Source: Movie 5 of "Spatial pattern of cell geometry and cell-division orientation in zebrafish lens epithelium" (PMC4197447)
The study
The authors image living zebrafish embryos by confocal microscopy to examine cell-cycle phase, cell division and cell shape in the lens epithelium, the single layer of cells covering the lens fiber core.

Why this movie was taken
It follows nuclei over time in a wild-type lens of the double transgenic line Tg(h2afv:GFP; EF1α:mCherry-zGem). Green is GFP fused to a histone H2A variant, marking chromatin in all nuclei. Red is mCherry fused to a Geminin fragment, a reporter for S/G2/M phases; overlap looks yellow to orange. The same line also labels nuclei of the neural retina around the lens. Single panel, no labels, clock or scale bar. Time-lapse scans in the study were made every 15 min at 24°C; the interval and exact age for this file are not stated.

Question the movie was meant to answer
How do the chromatin and Geminin signals in individual nuclei behave over time, and can they be used to follow cell-cycle phase and division in the living lens epithelium?

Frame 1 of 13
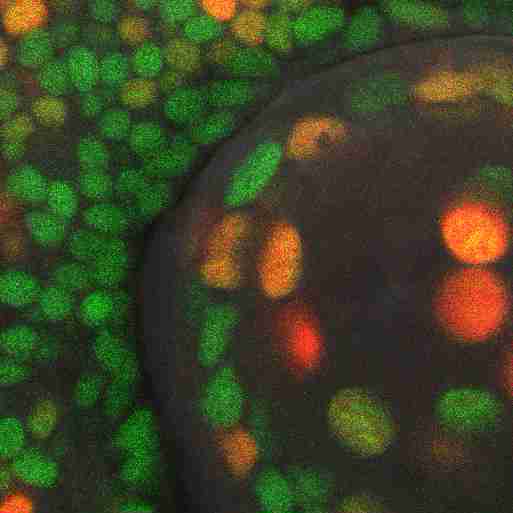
The lens epithelium is caught here as an unsynchronised proliferating layer, with neighbouring cells in different cell-cycle phases. This single sheet covers the fiber core and normally supplies new cells, which move toward the lens margin, leave the cycle and elongate into fibers. H2A-GFP stays with chromatin throughout the cycle. The Geminin fragment builds up through S and G2, then is destroyed after APC/C activation late in mitosis and kept low through G1. A cycling cell should therefore gain Geminin signal gradually, condense and divide its chromatin, and give two Geminin-poor daughters; the movie tests whether single nuclei can be followed through that sequence.

The optical section cuts the epithelium as a row of nuclei along the lens margin. Some carry only H2A-GFP, fitting G1 or cell-cycle exit, while others hold Geminin, probably in S or G2. The larger nuclei inside that row lie in the fiber core. By 36 hpf zebrafish lenses already have primary fibers elongating in the centre (PMC1183199), so these are probably fiber-cell nuclei, and the strong Geminin in several may be reporter not yet cleared rather than proof of active S/G2. No metaphase plate or separating chromatids are evident. Across the dark lens border, retinal nuclei are smaller and crowded; most of those nearest the lens lack Geminin, perhaps G1 progenitors or newly postmitotic neurons, which one frame cannot separate.

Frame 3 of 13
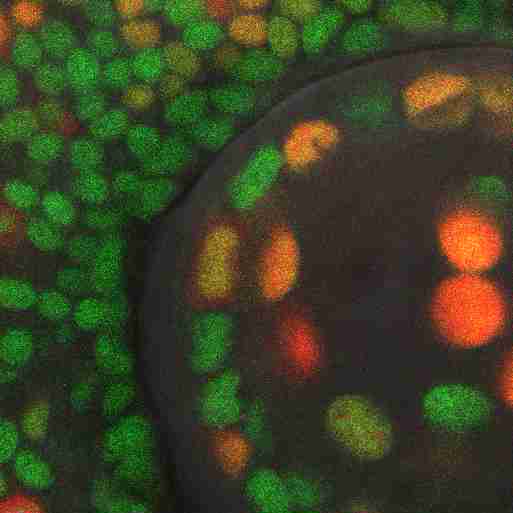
One epithelial cell near the lens margin may be entering mitosis. Its nucleus still held Geminin together with H2A-GFP midway through this interval, but now H2A-GFP dominates its chromatin and a diffuse Geminin haze surrounds it. Nuclear-envelope breakdown would do this: soluble mCherry-Geminin escapes into the cytoplasm while H2A-GFP stays bound to DNA. APC/C destruction alone should dim the reporter without creating a halo. The chromatin is still broad, with no clear plate or separation, so prophase to prometaphase is only a tentative reading; a similar haze beside this nucleus in the first frame shows that an out-of-focus Geminin-positive neighbour could look alike.

In the fiber core, the two large central nuclei remain separate, smooth and Geminin-rich. The lower one brightens in both markers, so a focal shift may contribute. A nearby Geminin-rich, H2A-poor core nucleus fades without visible division, which cannot be read as mitotic exit. The Geminin-poor nuclei of the epithelial row stay so, as expected for G1 or cell-cycle exit.

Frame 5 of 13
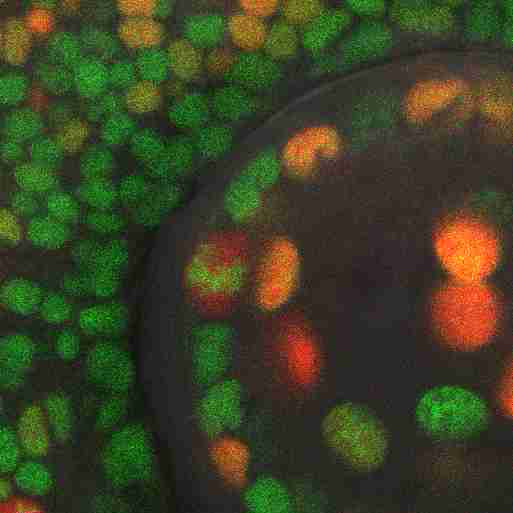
The margin cell is now convincingly in mitosis, which makes the overlapping-nucleus alternative much less likely. Its H2A-GFP chromatin first narrows into an irregular mass, then becomes a rough band across the nucleus's original long axis, with some chromatin projecting to one side. Geminin fills the increasingly rounded cell on both sides of that band. This fits late prometaphase approaching metaphase: the envelope has broken down, the spindle is probably gathering and reorienting chromosomes, and the persistent Geminin suggests APC/C has not yet destroyed most of it. If the band is a plate viewed edge-on, division would run roughly along the epithelium, keeping both daughters in the sheet. Chromatids have not visibly separated.

Other nuclei change shape without mitotic signs. One Geminin-rich neighbour keeps a deep notch, while a Geminin-poor nucleus appears two-lobed, from indentation or overlap. The lower central nucleus dims again without dividing, so focus probably explains its fluctuation.

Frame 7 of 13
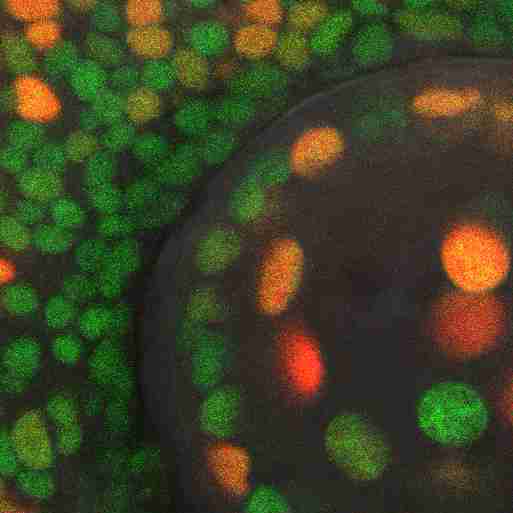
The margin cell completes chromosome segregation and begins re-forming two interphase nuclei. Its H2A-GFP band first splits into two compact, widely separated masses, fitting late anaphase or telophase, with only a dim Geminin haze between them. By the current frame the masses have become broader, dimmer, rounded nuclei, as expected when chromatin decondenses and envelopes reassemble. The Geminin loss fits APC/C-driven destruction around anaphase; the faint signal left in the daughters may be undegraded reporter re-imported into their nuclei. Both daughters lie along the lens margin, so the division kept them in the epithelial sheet. Their nuclei now sit closer together than the separating chromatin did, probably recentring as the spindle disassembles; cytokinesis itself is unlabelled.

The notched Geminin-rich nucleus becomes a smooth oval without dividing, so its indentation was reversible or a matter of viewing depth. In the retina, a Geminin-rich nucleus appears within one frame where only a faint signal lay, more likely nuclear movement into focus than rapid reporter synthesis.

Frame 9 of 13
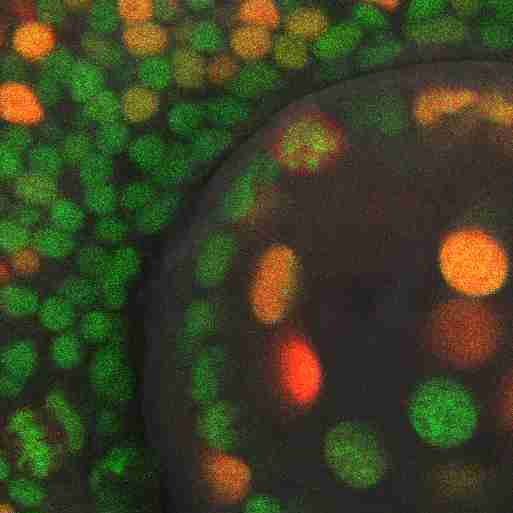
A second epithelial cell near the lens margin is entering mitosis. Its nucleus stays compact, with Geminin and H2A-GFP overlapping, until the final step of this interval. Then Geminin spreads into a halo around lumpy, H2A-rich chromatin. Nuclear-envelope breakdown explains this abrupt separation best, and the coarse chromatin suggests prometaphase. The persistent halo implies that most Geminin has not yet been destroyed; no plate or chromatid separation is visible. This repeats the first cell's entry into mitosis, making the marker sequence a more convincing readout.

The two margin nuclei that appear to be the earlier daughters lose most of their remaining Geminin tint while keeping H2A-GFP. Continued APC/C-dependent degradation would do this as they enter G1. In the fiber core no nucleus divides; one central nucleus dims in both markers while a Geminin-rich neighbour stays bright and gains H2A-GFP, as expected if the section slips slightly deeper.

A retinal cell also enters mitosis. Its nucleus held intermediate Geminin until the start of this interval; its chromatin then turns lumpy and gathers into a rough band, with a weak Geminin haze spread around it, the same signature as in the lens. Its crescent-shaped neighbour shows no such change. Another retinal nucleus nearer the lens becomes a bright, irregular arc around a dark interior, which condensation, overlap or cell death could produce.

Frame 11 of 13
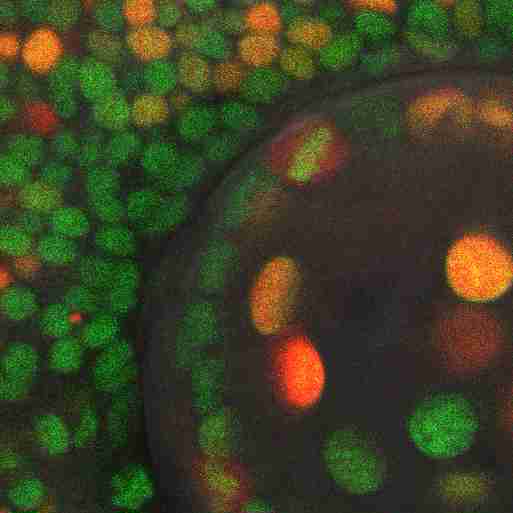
The second margin cell reaches metaphase while a third, farther along the margin, enters mitosis. In the second cell, prometaphase chromatin stays lumpy for one more frame, then H2A-GFP condenses into a straight bar with Geminin filling the rounded cytoplasm on both sides. Spindle forces have probably aligned the chromosomes before APC/C has cleared the reporter. The plate lies closer to parallel with the lens border than across it, about 20 degrees off, so division would be oblique unless the spindle rotates. The third cell's compact, Geminin-rich nucleus abruptly becomes H2A-rich chromatin inside a Geminin halo, again fitting envelope breakdown. Three lens entries now support that signature.

The mitotic retinal cell advances too. Its chromatin forms a metaphase-like bar with faint Geminin on both sides, then the bar disappears and a compact, Geminin-poor mass lies to one side of its former position. Anaphase fits, but the sister mass is not distinct yet. Another bright retinal nucleus loses both markers, so a focal change explains it better than Geminin degradation.

In the fiber core, one oval nucleus that began with intermediate Geminin has faded to about the background level while keeping most of its H2A-GFP. Reporter clearance without division fits this better than focus, which should dim both markers together.

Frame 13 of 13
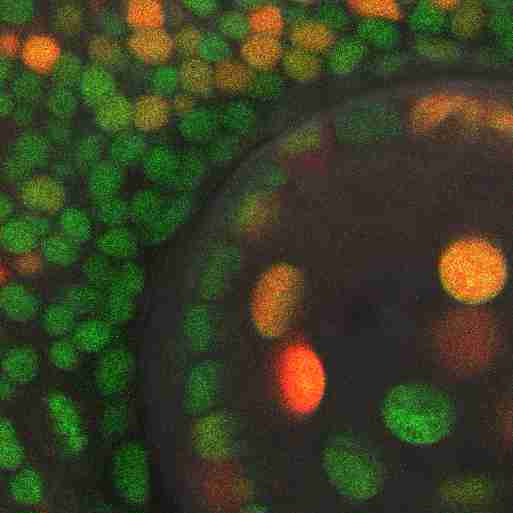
The second margin cell is probably completing mitosis after its plate turned. Its metaphase bar first becomes a broad, rounded H2A-GFP profile inside a persistent Geminin halo, as a plate would look once tilted toward face-on. By the current frame, a small chromatin mass lies against the lens border beside a faint Geminin haze. Anaphase with APC/C-driven Geminin destruction fits best, though the section has been slipping deeper into the lens, which could also dim both markers. The sister mass is not identifiable and probably lies at another depth, which could still be within the curved sheet, so the oblique division anticipated earlier is not established.

The third cell loses its distinct chromatin profile in one step, while a weaker Geminin haze persists through the current frame. It shows neither a plate nor resolved daughters; its chromatin may simply lie outside the section, so its outcome is unknown.

In the retina, two narrow, roughly parallel chromatin masses now flank the position of the earlier plate, both Geminin-poor. They are probably that cell's daughters, though their separation was not caught continuously. In the fiber core, the Geminin-rich nuclei remain undivided.

Among lens cells only the first division was followed clearly into Geminin-poor daughters: the markers track the cycle while a cell stays in the optical section.

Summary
The lens epithelium is an unsynchronised proliferating sheet whose cells hold Geminin reporter before mitosis and lose it late in mitosis, while H2A-GFP stays on their chromatin. The view matches the study's 37 hpf z-stack of the same lens most closely at frame 5. If the 15-min interval applies, the 13 frames cover about 3 h, from roughly 36 to 39 hpf. The section slips slightly deeper into the lens after frame 6.

The first margin cell releases Geminin into its cytoplasm around frame 3 (about 30 min). It forms a metaphase-like band by frame 5, segregates its chromatin in frame 6 and has two re-forming nuclei by frame 7. Those nuclei are Geminin-poor by frame 9, so the cell goes from envelope breakdown to daughter nuclei in roughly 1 h.

A second margin cell enters mitosis at frame 9 and reaches metaphase at frame 11. By frame 13 it has probably passed anaphase, but only one chromatin mass is identifiable. A third enters at frame 11, then loses its distinct chromatin profile. A retinal cell enters mitosis at frames 8–9, forms a bar by frame 10 and has probably separated its chromatin by frame 12. The large inner nuclei lie in the fiber core and never divide, although several are Geminin-rich.

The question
The movie answers partly. For mitosis the markers work well: three lens cells and one retinal cell release Geminin around H2A-labelled chromatin, and two of the lens cells form plates or bands (frames 5 and 11). The first cell is followed into two daughters that lose Geminin (frames 6–9), as expected for G1 entry.

Interphase is less clear. No nucleus is convincingly followed gaining Geminin from G1 into S; faint tints in margin nuclei come with overlap or focal change. Geminin cannot separate S from G2, nor its absence G1 from cell-cycle exit. In the fiber core, Geminin alone does not show that a cell is cycling. Focal drift changes brightness, and the second and third lens divisions were not resolved into daughter pairs (frame 13).

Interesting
1. A fiber-core nucleus loses Geminin without mitosis. Its signal falls from an intermediate level in frame 1 to about background by frame 11, while most H2A-GFP remains. In the study's z-stacks many fiber-core nuclei are Geminin-rich at 37 hpf and nearly all are Geminin-poor at 49 hpf, so this may be one cell clearing reporter as it differentiates. Confidence in the decline is high, since focus should dim both markers; the cause is uncertain, and these cells might have stopped with replicated DNA. EdU, DNA-content measurement and a fiber marker would test this.

2. The second dividing cell's nucleus has a dark hollow or deep notch in frames 1–5, smooths by frame 7 and enters mitosis at frame 9. In another movie of the study, an epithelial nucleus is also notched or lobed while Geminin-positive, then enters mitosis. Cytoskeletal forces or crowding might indent the envelope. Confidence that the notches are real is moderate, because optical sectioning could exaggerate them. Lamin and microtubule reporters imaged in 3D would test the cause.

3. The first cell's plate lies across the epithelial layer, whereas the second's starts nearly parallel to the lens border, then looks broad and rounded in frame 12. The spindle may rotate late to keep daughters within the sheet. Confidence is low, since one section cannot define a 3D axis. Z-stacks with a spindle reporter would test it.

